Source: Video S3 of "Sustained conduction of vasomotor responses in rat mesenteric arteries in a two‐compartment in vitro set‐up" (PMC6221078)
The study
The authors cannulate isolated second- and third-order mesenteric arteries from male Wistar rats in a modified pressure myograph. A septum with a thin latex membrane divides the bath, so one half of the vessel ("local") can receive a drug while the other half ("remote") does not. They test whether changes in vessel diameter are conducted along the wall.

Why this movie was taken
To look for transient responses with both halves in view. The artery lies horizontally in normal MOPS buffer at 60 mm Hg; the local compartment (left) is then switched to buffer with 100 mmol/L KCl, a depolarizing solution. The remote compartment is on the right; the dark central band is the septum. Transmitted light, no fluorescent marker; 2.5x objective, images taken at 7 per second. No clock is printed. Scale bar 100 µm.

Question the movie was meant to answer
Does the vessel diameter change on either side of the septum when high potassium is applied to one side, and if so, when and how?

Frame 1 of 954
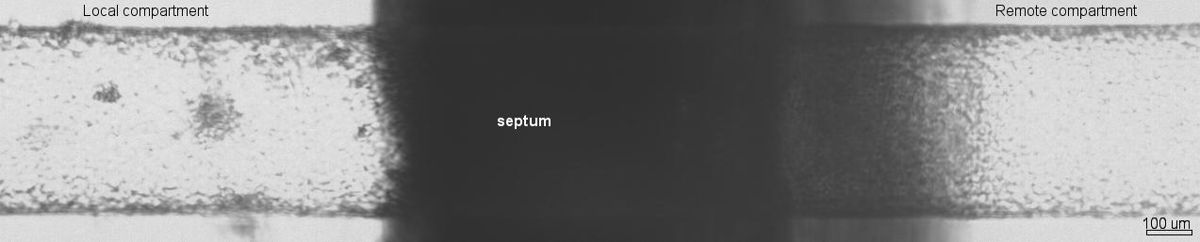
This artery is a pressurized tube whose diameter is set by the smooth muscle wrapped around it. An endothelial layer lines the lumen, and outside the muscle lies an adventitia, whose residual tissue probably makes some of the dark clumps over the local segment; others could be debris in the bath. At 60 mm Hg the pressure stretches the wall outward, and the muscle opposes it as far as its calcium-driven myosin activity allows. At rest, potassium efflux keeps the muscle membrane negative and most voltage-gated (L-type) calcium channels closed. Raising external potassium to 100 mmol/L collapses that gradient, which in other arteries depolarizes the muscle, admits calcium and causes constriction. Gap junctions couple muscle and endothelial cells, so depolarization might spread under the septum to muscle that never meets the potassium; the remote half tests whether it does so strongly enough to change diameter there.

For now both halves appear relaxed and wide. The walls run straight and parallel, and the outer diameter is just over 400 µm on each side by the scale bar, with no constricted ring or taper at the septum. That fits muscle with little active tone, as is common in isolated mesenteric arteries, although one frame without a passive diameter cannot exclude some. The local and remote segments therefore start nearly matched, each serving as its own baseline.

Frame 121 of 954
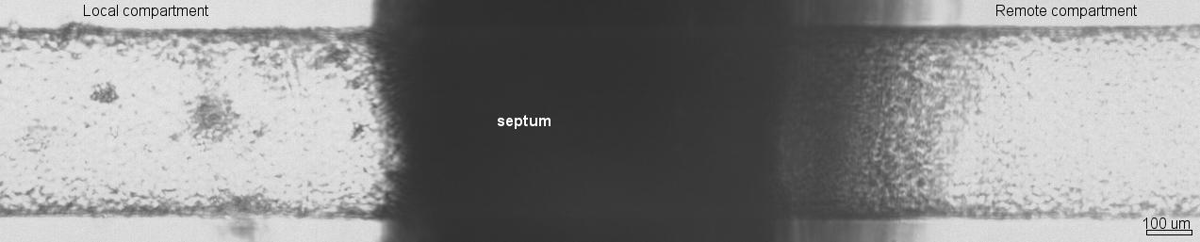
The artery holds a steady resting diameter: over about 17 s, the outer walls of both the local and remote segments stay roughly 400 µm apart, straight and parallel. The adventitial clumps on the local segment also keep their places, so the wall is neither shortening nor twisting. Neither half shows the rhythmic narrowing and widening (vasomotion) that synchronized calcium oscillations in smooth muscle produce in some mesenteric arteries. Contractile force and pressure are therefore in balance, probably with little calcium entry, and any later narrowing should stand out against this baseline.

Nothing yet shows that potassium has reached the local muscle; the solution switch may not have happened, or the new buffer may still be washing in. The back-and-forth shading on the remote side of the septum is probably the flexible latex shifting, since the vessel edges there do not move with it, and should not be read as a contraction wave.

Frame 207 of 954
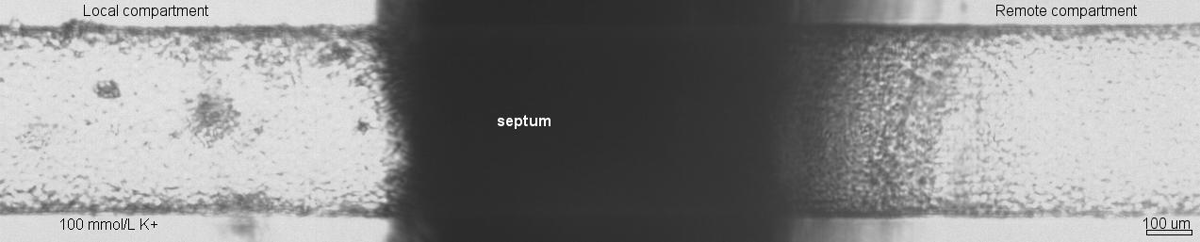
The local muscle has not visibly contracted yet, although the high-potassium label appeared about 1 s ago, at about 28.6 s. Both segments still hold just over 400 µm, with straight, parallel walls. At about 17-19 s both halves slid sideways together by up to about 8 µm and then returned, keeping their diameters; debris in the bath moved with them. This was therefore a nudge to the whole preparation rather than a wall response, and it ended about 9 s before the label. Around the label itself one wall clump moves by less than 10 µm as the local texture blurs slightly, so the local bath is probably just being disturbed.

The label marks the switch, not the moment potassium reaches the muscle. The new buffer must probably still replace the old and diffuse through the adventitia. Depolarized muscle then needs time for calcium to enter, activate myosin light chain kinase through calmodulin and build force. An unchanged diameter this early therefore does not argue against depolarization.

Beside the septum, the same remote wall texture returns to the same place whenever the shadow withdraws, which supports moving latex rather than a contracting wall.

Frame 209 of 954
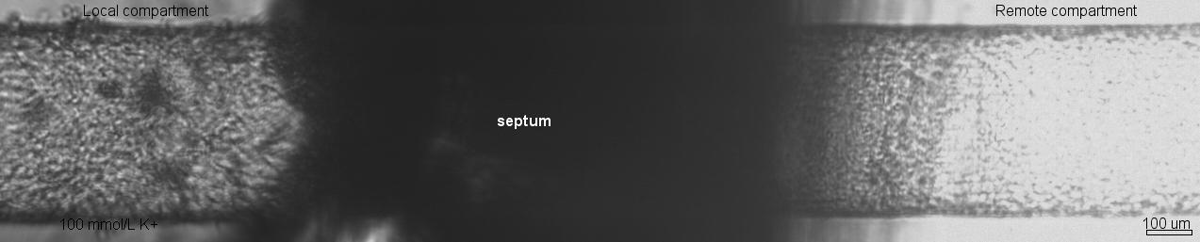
The local muscle shows no contraction in this step: its outer walls remain at least as far apart as before, roughly 400 µm, while the view of that half changes abruptly. Within about 0.3 s the local segment darkens, its wall texture sharpens and blurs in patches, and the septum's shadow spreads over the nearby wall. Smooth muscle builds force over seconds, through calcium entry and myosin phosphorylation, so a contraction is unlikely to do this. Buffer is probably being drained or added, with a moving fluid surface bending the light and perhaps pushing the latex; the apparent shift of the adventitial clumps along the vessel could be refraction or real displacement, so small local diameter changes cannot be trusted now.

This is the first visible sign consistent with the solution exchange, but it does not show that potassium has reached the muscle. The remote segment keeps its diameter and wall texture, so no conducted response is visible and the disturbance is confined to the local side.

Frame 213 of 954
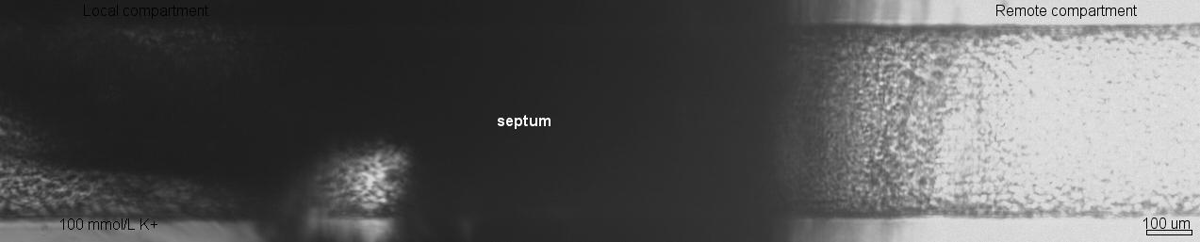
The local muscle's response cannot be judged at this moment, because most of that segment is lost from view. Until about 0.3 s before this frame its outer walls were still roughly 400 µm apart, with no narrowing; then, within a single frame interval (about 0.14 s), darkness covered nearly all of it. Smooth muscle cannot shorten that fast, so this is most likely a fluid surface sweeping past and deflecting the light as the local bath is exchanged, which strengthens the earlier reading. The one wall edge still visible lies about where it was, and a patch of wall formerly in the septum's shadow lines up with it, so the artery has probably not collapsed or been displaced far.

The remote segment keeps its diameter and wall texture. Both halves share one lumen, so this suggests that the distending pressure is holding. It says nothing yet about conduction, since potassium may not have reached the local muscle.

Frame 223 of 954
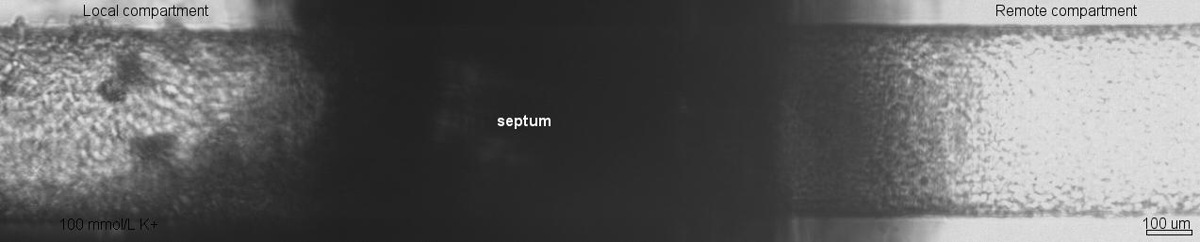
The local muscle probably has not contracted strongly yet. About 1.4 s on, much of the local segment is visible again, still broad, with no constricted ring. Its upper edge lies about level with the remote one, but its lower edge is in shadow, so a small narrowing cannot be excluded. The sharpest wall clump lies close to its earlier place, whereas the largest clump and the debris outside the vessel both appear displaced by tens of micrometres in a similar direction. Slanting light would do this to objects lying out of the vessel's plane, so the largest clump probably floats or rests off the wall. In between, single wall edges appeared and vanished within one or two frames, far faster than smooth muscle can shorten, which supports a fluid surface moving during the bath exchange. The lower edge briefly lay about 20 µm nearer the vessel axis, but with the opposite wall hidden, refraction or sideways movement explains this as well as contraction does.

The remote segment keeps its diameter just over 400 µm, so any depolarization begun locally has produced no conducted constriction. Potassium may only now be reaching the local muscle, whose calcium entry and force would still need time to develop.

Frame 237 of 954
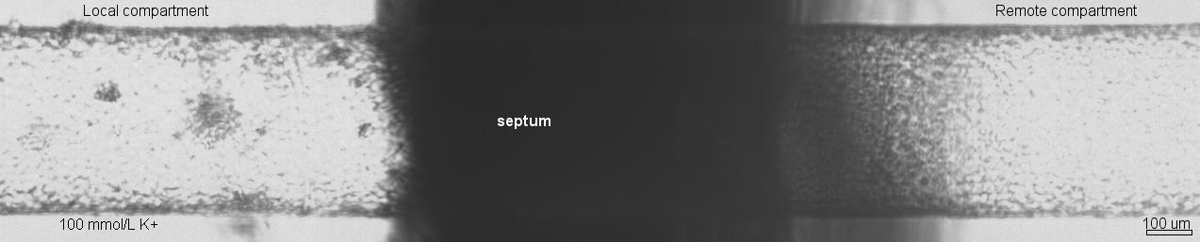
The local muscle has still not visibly contracted, and its diameter can be judged again. About 2 s on, the view of that half clears within 0.3 s, showing straight, parallel walls just over 400 µm apart, matching the remote segment, with no ring or taper beside the septum. The sudden clearing suggests that the bath has been refilled, probably with the high-potassium buffer, so the muscle may only now be meeting its full depolarizing stimulus. Potassium still has to diffuse through the adventitia, and calcium entry and myosin phosphorylation must then build force against 60 mm Hg.

The wall clumps lie where they did before the exchange, so the artery has been neither displaced nor twisted by it, and the brief inward shift of the lower edge was probably optical. The largest clump jumps back together with the bath debris, as expected if it lies off the vessel.

The remote segment also remains wide; its changing shade beside the septum leaves the vessel edges unmoved. With no local constriction yet, this does not test conduction.

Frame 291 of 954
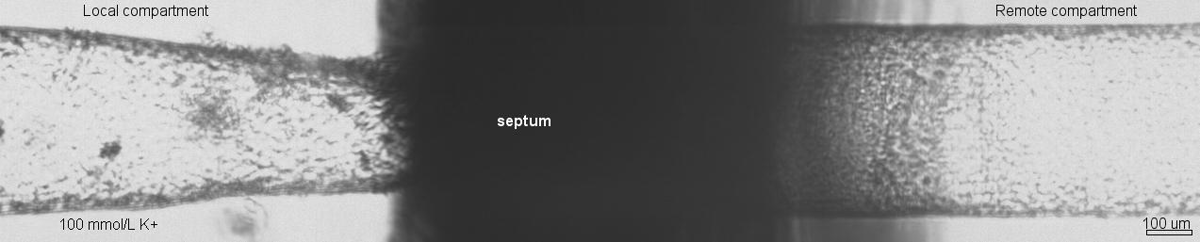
The local smooth muscle is now contracting. Narrowing began within about 1 s of the view clearing, at about 34.5-35 s, so it started almost as soon as the bath was refilled. The 400 µm nearest the septum began within about 0.7 s of one another, which argues against a slow front creeping along that stretch. Both edges move inward, fitting potassium depolarization, calcium entry and growing myosin force. Narrowing was fastest beside the septum, about 18 µm/s against 5 µm/s some 600 µm away, so the segment tapers: roughly 295 µm at the septum and still just over 400 µm at its far end at about 41.6 s. It also comes in surges, with one near 36.4 s and another rising now, shared along most of the segment. Pulsed potassium delivery or activation coordinated between coupled cells could do this.

The wall rotates as well. A clump about 580 µm from the septum starts sliding around the vessel at about 34.5 s, before its own stretch has narrowed, and turns about 35° by now. Contraction nearer the septum therefore probably twists the wall and carries the still-relaxed part with it. The largest clump stays put, so it is probably debris off the vessel.

The remote muscle keeps its diameter, with straight walls up to the septum. Constriction therefore has not visibly crossed; any conducted depolarization has so far been too weak, or has faded beneath the septum, to narrow it.

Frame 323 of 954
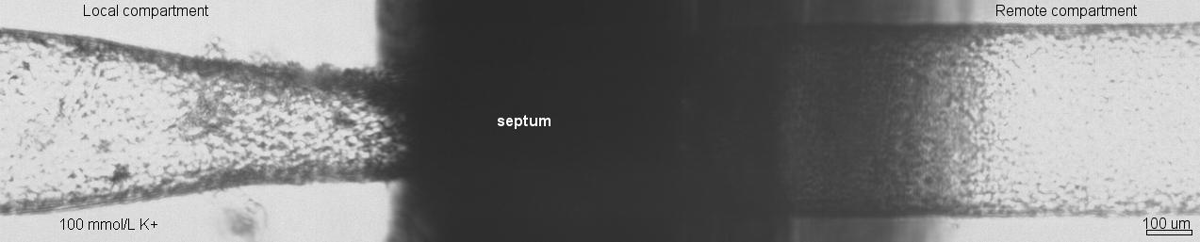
The local smooth muscle keeps contracting, and strong constriction now reaches further from the septum. Over about 4.6 s the artery narrows beside the septum from roughly 295 to 250 µm and becomes a neck about 300 µm long, while the far end stays near 400 µm. The surge that was building peaks near 42 s at nearly the same moment along the segment and then fades by about 45 s; even the far end loses its first few micrometres during it. The neck's slowing may also mean that its muscle is approaching a new balance with pressure. The lengthening neck could reflect potassium reaching more muscle, cells responding with different delays, or depolarization spreading between coupled cells; the frames cannot separate these.

At the neck, wall texture grows denser and the edges look thicker, as expected when a wall of nearly constant volume shortens around its circumference. Several wall clumps continue toward the lower edge, supporting rotation alongside narrowing.

The remote muscle remains wide, with straight edges even beside the septum. Sustained, deepening local constriction therefore still produces no visible conducted narrowing, which weakens the idea that the remote response was merely waiting for a stronger local one.

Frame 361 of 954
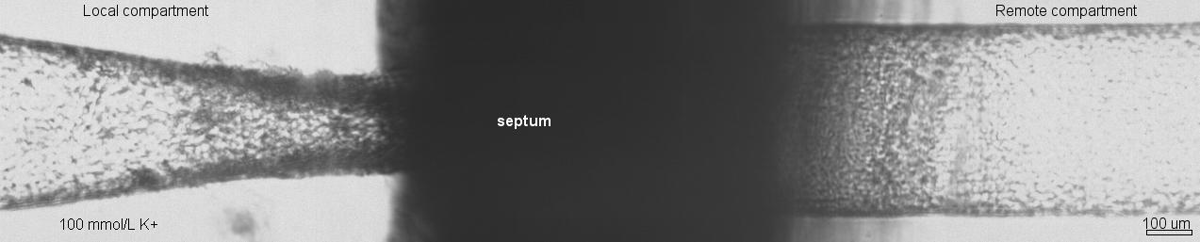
The local constriction is still deepening and now clearly involves the muscle farthest from the septum within view. Over about 5.4 s the neck narrows from roughly 250 to 220 µm, while the far end, which had lost less than 10 µm, begins to close in earnest at about 48 s and reaches about 380 µm. Muscle along the whole visible local segment therefore probably now generates force, with the far part lagging. Later arrival of potassium or slower activation could explain the lag; the frames cannot tell these from spread between coupled cells. One wall clump reaches the lower edge and shifts about 60 µm toward the septum, so the wall is probably also pulled lengthwise toward the stronger neck. A clump close beside the septum stops turning at about 49 s, after roughly 45°, as narrowing there slows. The tuft on the upper edge barely moves and may not be firmly attached to the wall.

The remote muscle remains wide. As the latex shadow withdraws, wall closer to the septum becomes clear, also at full width, with its texture in place. Any conducted constriction would thus have to end under the septum, out of view.

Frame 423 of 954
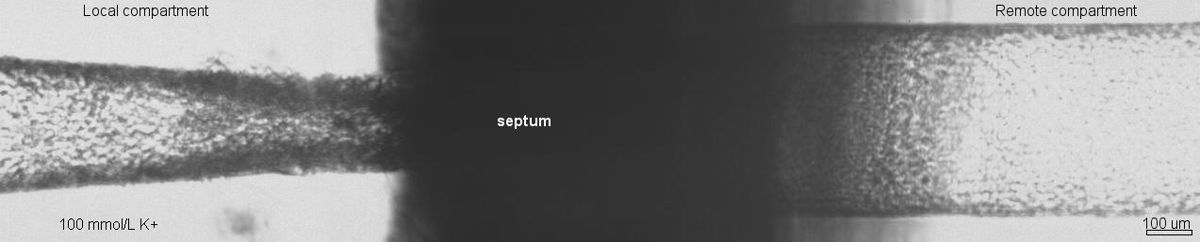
The local muscle far from the septum is now catching up, while the neck has almost reached its limit. Over about 9 s the far end of the visible segment closes from about 380 to 295 µm, fastest at about 10 µm/s near 53-54 s, clearly faster than before. The neck changes little, from about 220 to 210 µm, so its muscle is probably near a new balance with pressure, with sustained depolarization keeping calcium and myosin force up. The taper flattens, and the dark wall bands thicken farther from the septum as more muscle shortens.

The far muscle was therefore mainly delayed rather than weak. In rat mesenteric arteries primed to fire action potentials, calcium waves and constriction travel at about 3 mm/s (PMC6169741) and would cover this distance, under 1 mm, in about 0.3 s. A lag of more than 10 s better fits slow potassium arrival, or slower activation, than such electrical spread.

The remote segment keeps its diameter, and after the latex shadow sweeps over it and withdraws, the same wall texture reappears. Even with nearly all visible local muscle contracting, no conducted constriction appears.

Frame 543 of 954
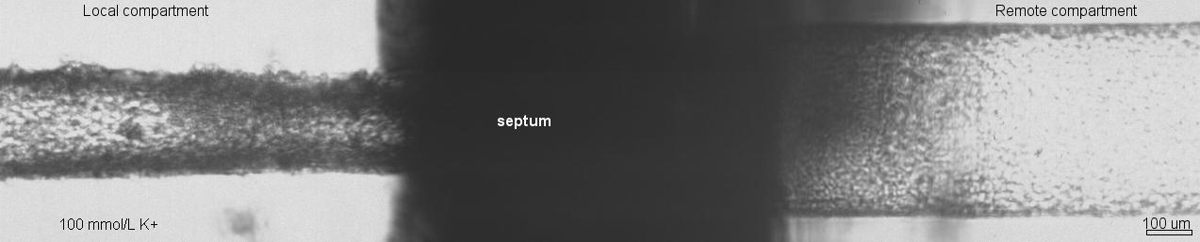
The local artery has nearly reached a new, fairly uniform constricted state, a little over half its resting diameter. Over about 17 s the muscle farthest from the septum closes from roughly 295 to 240 µm, mostly in the first 10 s or so, then levels off; the neck stays near 210-220 µm, where adventitial tags turning onto its outline blur the edge by several micrometres. The far muscle thus nearly catches up, strengthening the view that it was delayed rather than weak. The holding diameter fits maintained depolarization and calcium entry, with force probably balancing pressure at this smaller radius.

The clump that had reached the lower edge passes around it and drifts back toward the axis, now probably on the opposite face, slowing as narrowing slows. If so, the wall about 530 µm from the septum has turned through roughly half a circle since contraction began, against about 45° close to the septum. Contraction therefore twists the segment, with the wall held at the septum and turning more with distance from it.

The remote muscle keeps its width, and its texture returns as the latex shadow withdraws. Even a near-maintained local constriction, held for many seconds, produces no visible conducted narrowing or dilation there.

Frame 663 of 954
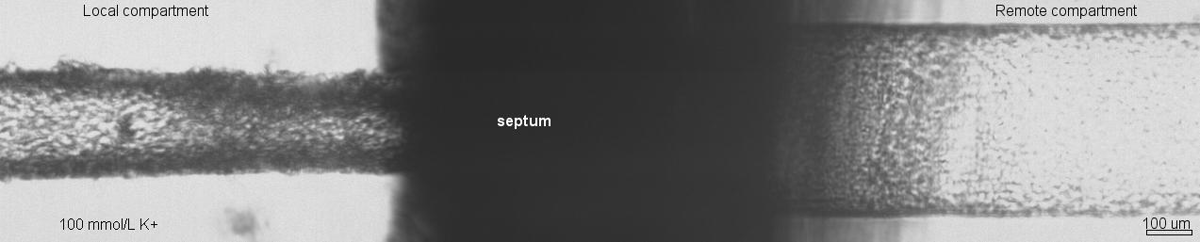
The local muscle is now in a sustained contraction, with the neck near 210-225 µm and the far end near 240 µm, changing by no more than about 2 µm over 17 s. Its wall clump moves only slightly, so shortening and rotation have almost stopped. Neither relaxation nor vasomotion appears. In other arteries, high potassium holds the membrane depolarized, keeping some L-type channels open and suppressing the voltage swings behind many oscillations; that, perhaps with increased calcium sensitivity, probably maintains the force here.

The remote muscle still holds its resting width. A small dark spot on its wall beside the septum reappears as the latex shadow comes and goes, and the wall texture has moved by only a few micrometres as a whole, without rotating, so the twist and shortening of the local half are not visibly carried across. Depolarization may still cross the roughly 0.9 mm septum, but too weakly to open enough calcium channels. The absence of dilation I noted earlier is weak evidence, since a remote segment with little tone has little room to widen. This movie has not yet shown that the remote muscle can contract.

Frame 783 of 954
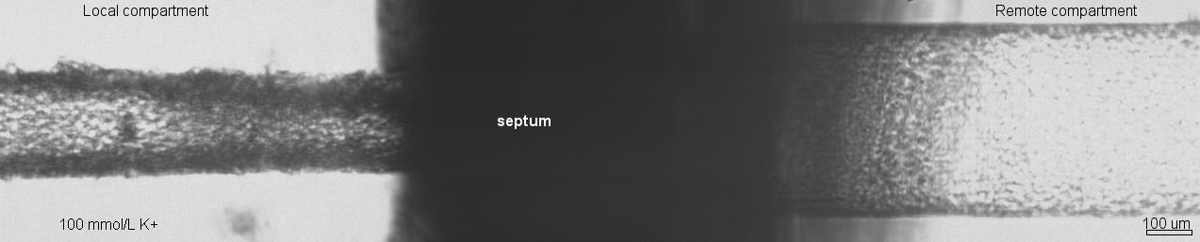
The local muscle goes on holding its contraction and even tightens very slowly: over another 17 s the far end creeps from about 240 to 235 µm and the neck by about 4 µm, with the wall clump almost still. More than a minute after narrowing began, the muscle shows no sign of relaxing, so calcium entry and myosin force are probably still being maintained. In other smooth muscle, slower cross-bridge cycling can hold such force at a lower energy cost, but diameter alone cannot show whether that happens here.

The remote muscle keeps its width, and the same fine wall features return to their places after the latex shadow covers them. This longer wait also counts against a slow conducted response: in rat mesenteric arteries given local potassium pulses, the calcium rise spread at about 160 µm/s (PMC6169741) and would cross the septum's width in about 6 s. It also suggests that no large potassium leak has passed the latex, provided the remote muscle can contract, which remains untested here.

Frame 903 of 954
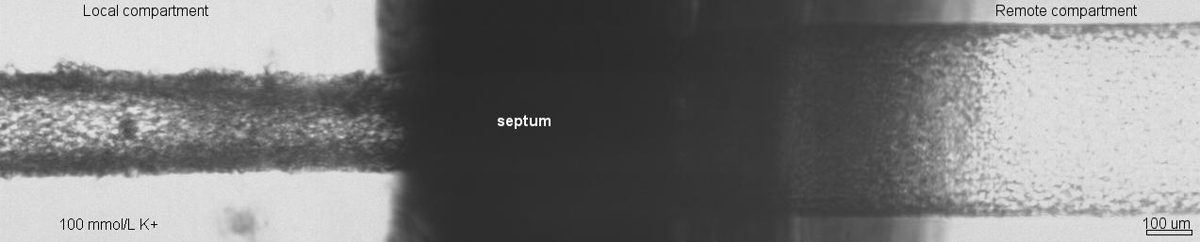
The local muscle keeps its contraction for another 17 s, more than 90 s after narrowing began, and goes on tightening slowly. The far end creeps from about 235 to 228 µm and the neck by about 3 µm, with the wall clump in place; the remote diameter does not drift, so this is real narrowing. Narrowing itself probably makes this state easier to hold: by Laplace's law, wall tension at a given pressure falls with radius, and the thickened wall spreads that load over more tissue.

The remote muscle remains wide, and its wall features beside the septum reappear in place between passes of the latex shadow. With the local stimulus sustained, electrical spread should long since have settled into a steady decline with distance, so waiting longer would not strengthen it. Remote potassium channels that open on depolarization may also hold the muscle below its contraction threshold: in rat mesenteric arteries, blocking them while priming L-type channels let a local potassium pulse constrict a whole 3 mm segment (PMC6169741). Membrane potential is not measured here. The movie therefore supports local constriction without visible conduction, provided the remote muscle can contract.

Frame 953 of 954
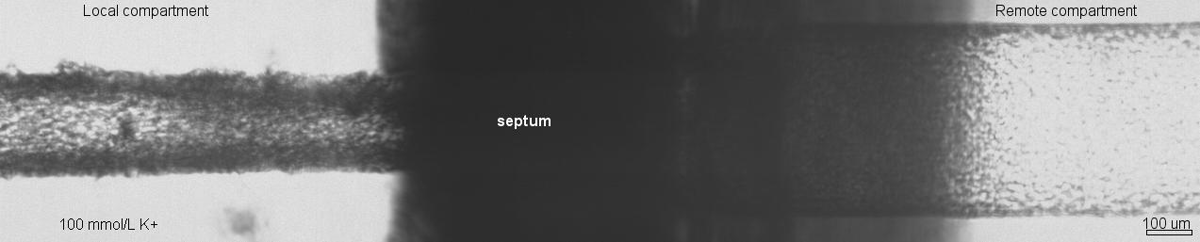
The local muscle is still holding its contraction when the movie ends, with no relaxation over the last 7 s: the neck stays near 210-220 µm, the far end near 227 µm, and the wall clump keeps its place. The movie ends without a washout, so it cannot show whether the constriction reverses.

The remote muscle remains just over 400 µm wide; its average diameter is within about 1 µm of its value before the potassium. Its fine wall texture lies still while the latex shadow is withdrawn, and the shadow's return by the last frame hides that wall without moving the edges beyond it. No transient narrowing was visible there either, as local constriction began or deepened.

This fits other work on unprimed rat mesenteric arteries, where a local potassium pulse raised calcium and constricted the wall no farther than about 1.5 mm (PMC6169741); here the visible remote wall begins about 0.9 mm from the exposed muscle. The failure to constrict probably reflects depolarization that stays below contraction threshold, weak coupling, or compression of the wall by the latex. Compression need not block coupling in this set-up, since two other recordings of the study show both halves oscillating nearly in step. Telling these apart would need remote membrane-potential recordings and a test that the remote muscle can contract.

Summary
Smooth muscle in the artery wall sets diameter by pulling against 60 mm Hg. High external potassium depolarizes it, which in other arteries opens L-type calcium channels and activates myosin. Both halves began wide, just over 400 µm, with no vasomotion. The potassium label appeared at about 28.6 s, and fluid exchange obscured the local half until about 34 s. Local muscle began contracting at about 34.5-35 s, almost together over the 400 µm nearest the septum and fastest beside it: that neck reached about 295 µm at 41.6 s, 250 µm at 46 s and 210 µm at 60 s. Muscle farther away lagged, closing in earnest from about 48 s and reaching 295 µm at 60 s and 240 µm at 77 s. The wall twisted as it narrowed. The local segment then held about 210-240 µm, tightening slightly until the end at 136 s, probably through maintained calcium entry and myosin force. Remote muscle kept its diameter to within about 1 µm on average, so any depolarization crossing the septum was too weak to narrow it.

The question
Yes on the local side: the artery constricts to a little over half its diameter, starting about 6 s after the label and within 1 s of the view clearing, and progressing away from the septum to a sustained plateau. Frames 237, 291, 323, 361, 423 and 543 show the onset and spread; 543 to 953 show the plateau. The remote half shows neither transient nor sustained change. The movie answers clearly for visible diameter, but only partly for conduction. The wall under the septum is hidden, membrane potential is not measured, and this remote muscle is never shown to contract, although in another recording of the study remote muscle constricts when phenylephrine bathes it. Little resting tone also leaves conducted dilation poorly tested. In other rat mesenteric arteries a local potassium pulse likewise failed to spread beyond about 1.5 mm unless potassium channels were blocked and L-type channels primed (PMC6169741).

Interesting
First, the near 400 µm starts almost at once, yet the far visible wall closes more than 10 s later, and narrowing comes in surges near 36 and 42 s that are shared along most of the segment. Uneven, pulsed potassium delivery is the likeliest cause; slower activation or coordinated activity between coupled cells remains possible. I am moderately sure of delivery for the lag, unsure for the surges. Adding dye to the potassium buffer while imaging muscle calcium would separate delivery from activation.

Second, wall clumps travel around the vessel as it narrows: about 45° close to the septum and probably about half a turn 530 µm away, starting there before that wall has narrowed. I am fairly sure of the twist, unsure of its cause. Muscle cells lying slightly helically could produce it, as they do lie in mouse carotid arteries (PMC4792346); mounting strain could contribute. Tracking surface beads and imaging labelled nuclei, with the cannula free to rotate, would test this.

Third, the constriction holds for about a minute at plateau without relaxing, and the far end even tightens by about 15 µm. Continued calcium entry, Rho-kinase calcium sensitization or slow cross-bridge cycling could maintain it. The plateau is clear, the mechanism a guess. Adding nifedipine or a Rho-kinase inhibitor during it, with calcium imaging, would help distinguish these.

